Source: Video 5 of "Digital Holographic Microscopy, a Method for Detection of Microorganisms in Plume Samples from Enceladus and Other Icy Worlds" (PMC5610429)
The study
The authors test a label-free, off-axis digital holographic microscope (405 nm light, field about 360 x 360 µm, depth about 800 µm) as a way to look for microorganisms in dilute water samples, using laboratory Bacillus subtilis and two Canadian High Arctic samples, a cold spring and glacier ice.

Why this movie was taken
The text cites it for movement paths in thawed White Glacier ice, apparently the sample concentrated 50-fold and kept overnight in half-strength 2216 marine broth. It is a computer plot, not a camera image: one 3-D box with coloured lines for paths. Horizontal axes carry numbers up to 350, probably µm; the vertical axis has no visible numbers. No dye is used; the meaning of the line colours is not stated. No clock is printed, and the frame interval is not given. The file has no descriptive caption; a similar 3-D plot exists for the spring sample, so the sample is not fully certain.

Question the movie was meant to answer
What paths, if any, do objects in the sample follow through the imaged volume over time?

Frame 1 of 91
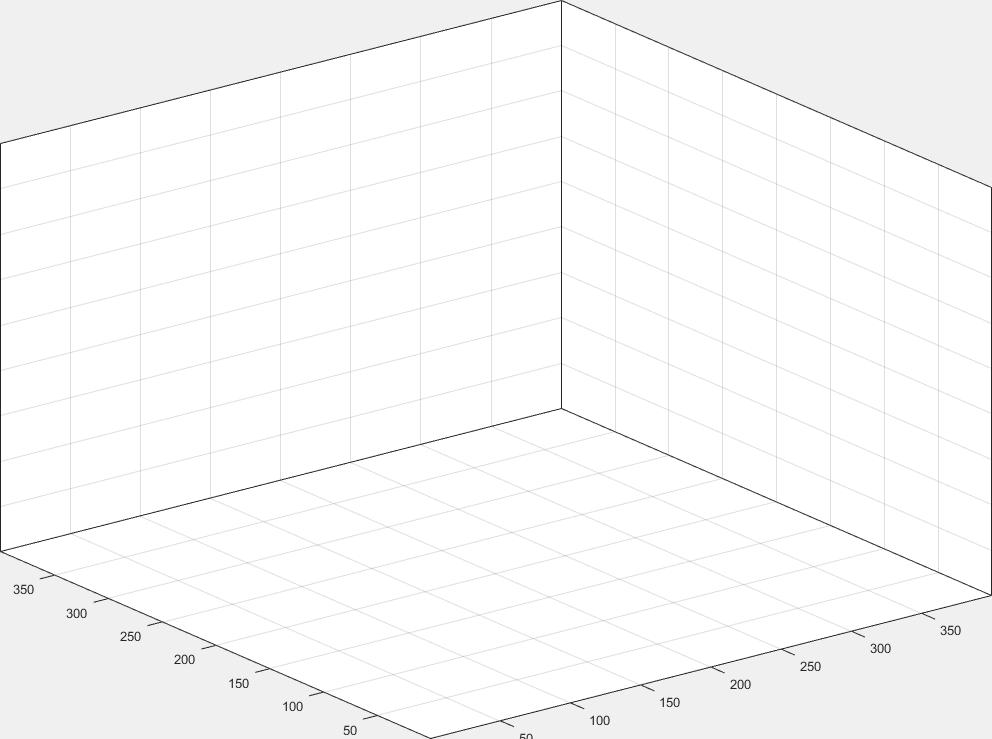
The system is probably a community of microbes from thawed White Glacier ice, concentrated and left overnight in half-strength marine broth, though the matching spring sample cannot be fully excluded. In ice, cells survive with little liquid water and food; thawing restores fluid around them, and broth supplies amino acids and salts that could let survivors rebuild their ion gradients and power motility. In well-studied swimming bacteria, ion flow through membrane motors turns helical flagella, driving the cell at roughly tens of µm per second along runs broken by reorientations. A dead cell or mineral grain of similar size only jitters by Brownian motion, sinks slowly, or drifts with its neighbours in a current.

The experiment asks which of these behaviours the objects show. Holography records cells without dye through their refractive index and follows them in depth, so a swimmer need not be lost when it leaves one focal plane. Long paths with independent directions would favour self-propulsion; shared, parallel paths would favour flow or settling.

At this moment no organism has a plotted path: the volume, about 360 µm across, is empty. That marks the start of the track record and does not show that the water lacks cells, or that they are still.

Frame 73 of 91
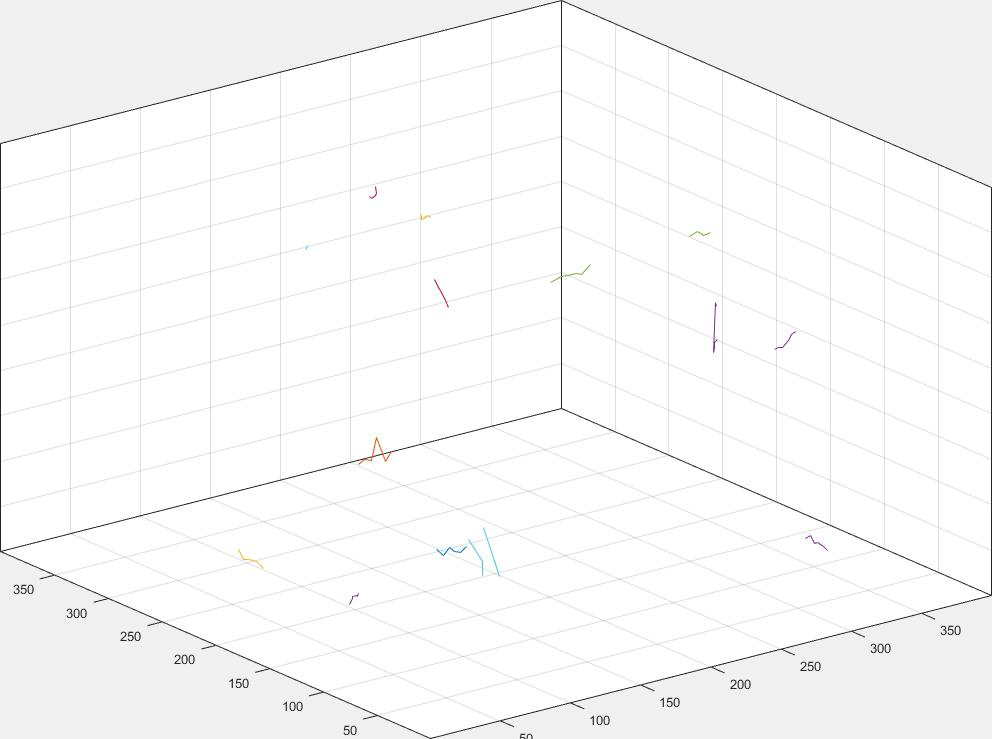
Objects in the thawed sample, probably microbial cells, have been travelling through the volume in different directions, so neither diffusion alone nor one uniform current explains them all. Paths start at frame 2, and each line drops its oldest segments as new ones are added, so the dozen or so lines now present, mostly 10-40 µm long in projection, show only recent positions. One object low in the volume advances steadily to one side from frame 2 to about frame 65, at least about 140 µm laterally, too persistent for Brownian motion. Others go the opposite way at the same time, some close by in projection.

Two objects reverse: one high in the volume turns near frame 33 and heads back, and another at mid-height hooks round near frame 60. In holograms of seawater, swimming bacteria were told from drift by greater speed, upstream travel or reversals (PMC4728210). A cell reversing its flagellar motor could produce such turns and so sample new water, making swimming a reasonable reading. Recirculating or changing flow could also do it, so motility is unproven. Zigzags and steep vertical strokes are weaker evidence, because depth error could produce them.

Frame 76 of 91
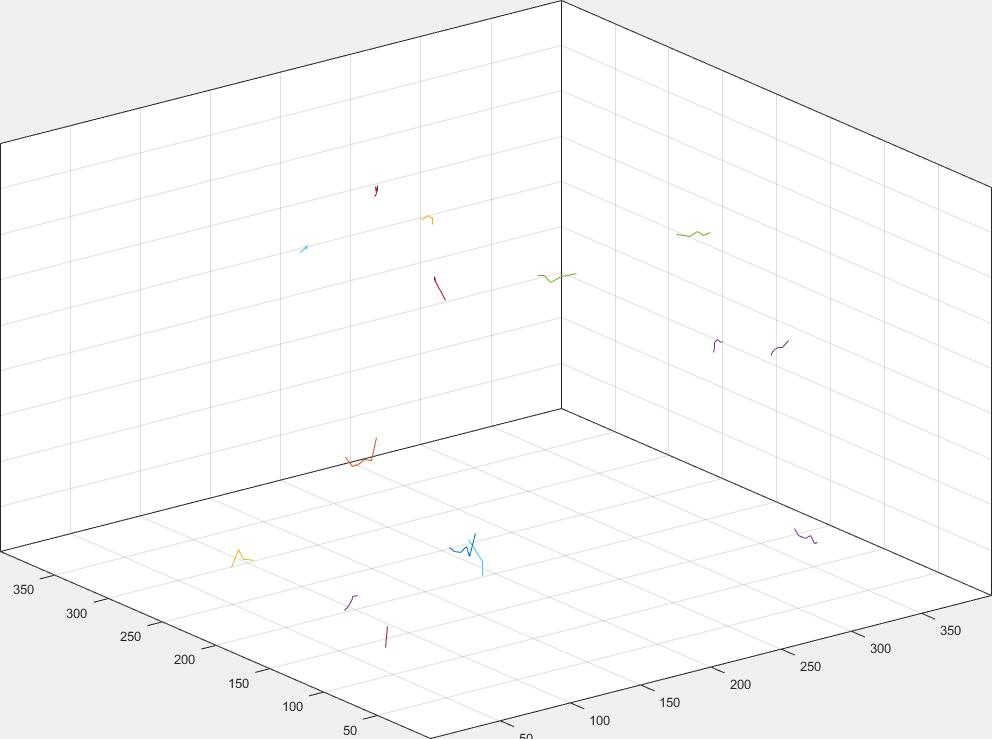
A shared drift now probably carries many of the objects, but it does not account for all their movement. About eight, scattered through the volume, advance toward the same side by a few to roughly 10 µm in projection, over only two new plotted steps, because frame 74 repeats frame 73. A weak current would carry living cells, dead cells and grains alike. Yet the mid-height object that turned near frame 60 is now among them, having first gone the other way while some of the others were already heading to this side, so a constant uniform flow cannot explain its whole path.

The best swimming candidate in this interval is an object low in the volume that still advances against the majority, as it has since about frame 52, by at least some 60 µm laterally. A flagellated cell could do this by outpacing the flow; recirculating water is the alternative, and its latest steep segment may be depth error. The broken line just ahead of it loses its older piece as the record ages, so no object need have left. A few others barely progress, consistent with jitter.

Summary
The system is probably microbes from thawed glacier ice, revived overnight in broth, although the spring sample cannot be fully excluded. In well-studied bacteria, ion flow drives flagellar motors that push cells along runs broken by turns. Water flow, sinking and Brownian motion also move cells, living or dead.

At frame 1 no object has a plotted path; paths begin at frame 2. Up to frame 73, objects advance in different directions at the same time, some steadily for dozens of frames, and two reverse, near frames 33 and 60. Between frames 73 and 76 about eight advance broadly toward one side, one low in the volume goes the opposite way, and a few barely progress. Opposed movers are still present after frame 76, and fewer paths remain by frame 91. Weak flow probably contributes, but one constant, uniform current cannot explain the set.

Old segments are dropped as new ones are added, so the short lines show recent positions and not whole journeys. Some frames repeat, and frame numbers cannot be converted to seconds.

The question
The movie answers this largely for geometry. Objects follow bent, zigzag paths at many places in the volume. Over its full record one low object covers at least about 140 µm laterally (frames 2-65), and another goes the opposite way by at least about 100 µm (about frames 52-91). Others stay nearly in place.

The movie does not establish that these objects are alive or swimming. Persistent, opposed and reversing travel argues against diffusion alone and favours swimming for some cells, but recirculating or changing flow remains possible. Depth error could produce the zigzags and steep segments. Without time or a vertical scale, speed cannot be measured. The empty frame 1 says nothing about whether cells were present.

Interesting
First, the opposed low object keeps its direction from about frame 52 to the end, against others plotted at the same time. It could be a cell swimming upstream or a particle in recirculating water. Confidence in the opposed direction is high; confidence in swimming is low to moderate. Adding passive beads and comparing live with killed cells, or with cells whose flagellar motors are inhibited, would separate these.

Second, two objects reverse at different times, near frames 33 and 60. Run-reverse swimming would do this, and reversals helped identify swimming bacteria in seawater holograms (PMC4728210). Flow that changes with place could also do it. Confidence in the turns is high; confidence in motor reversal is low. Mapping bead velocity in 3-D and subtracting it from each track would test this.

Third, a path low in the volume at frames 14-31 vanishes, and another appears at nearly the same projected spot at frame 76. This may be one almost still object, lost and found again, because a cell's orientation or weak scattering can hide it. Confidence is low, because projection hides depth. Checking the raw holograms, with fluorescently labelled cells imaged simultaneously, would show whether cells persist.

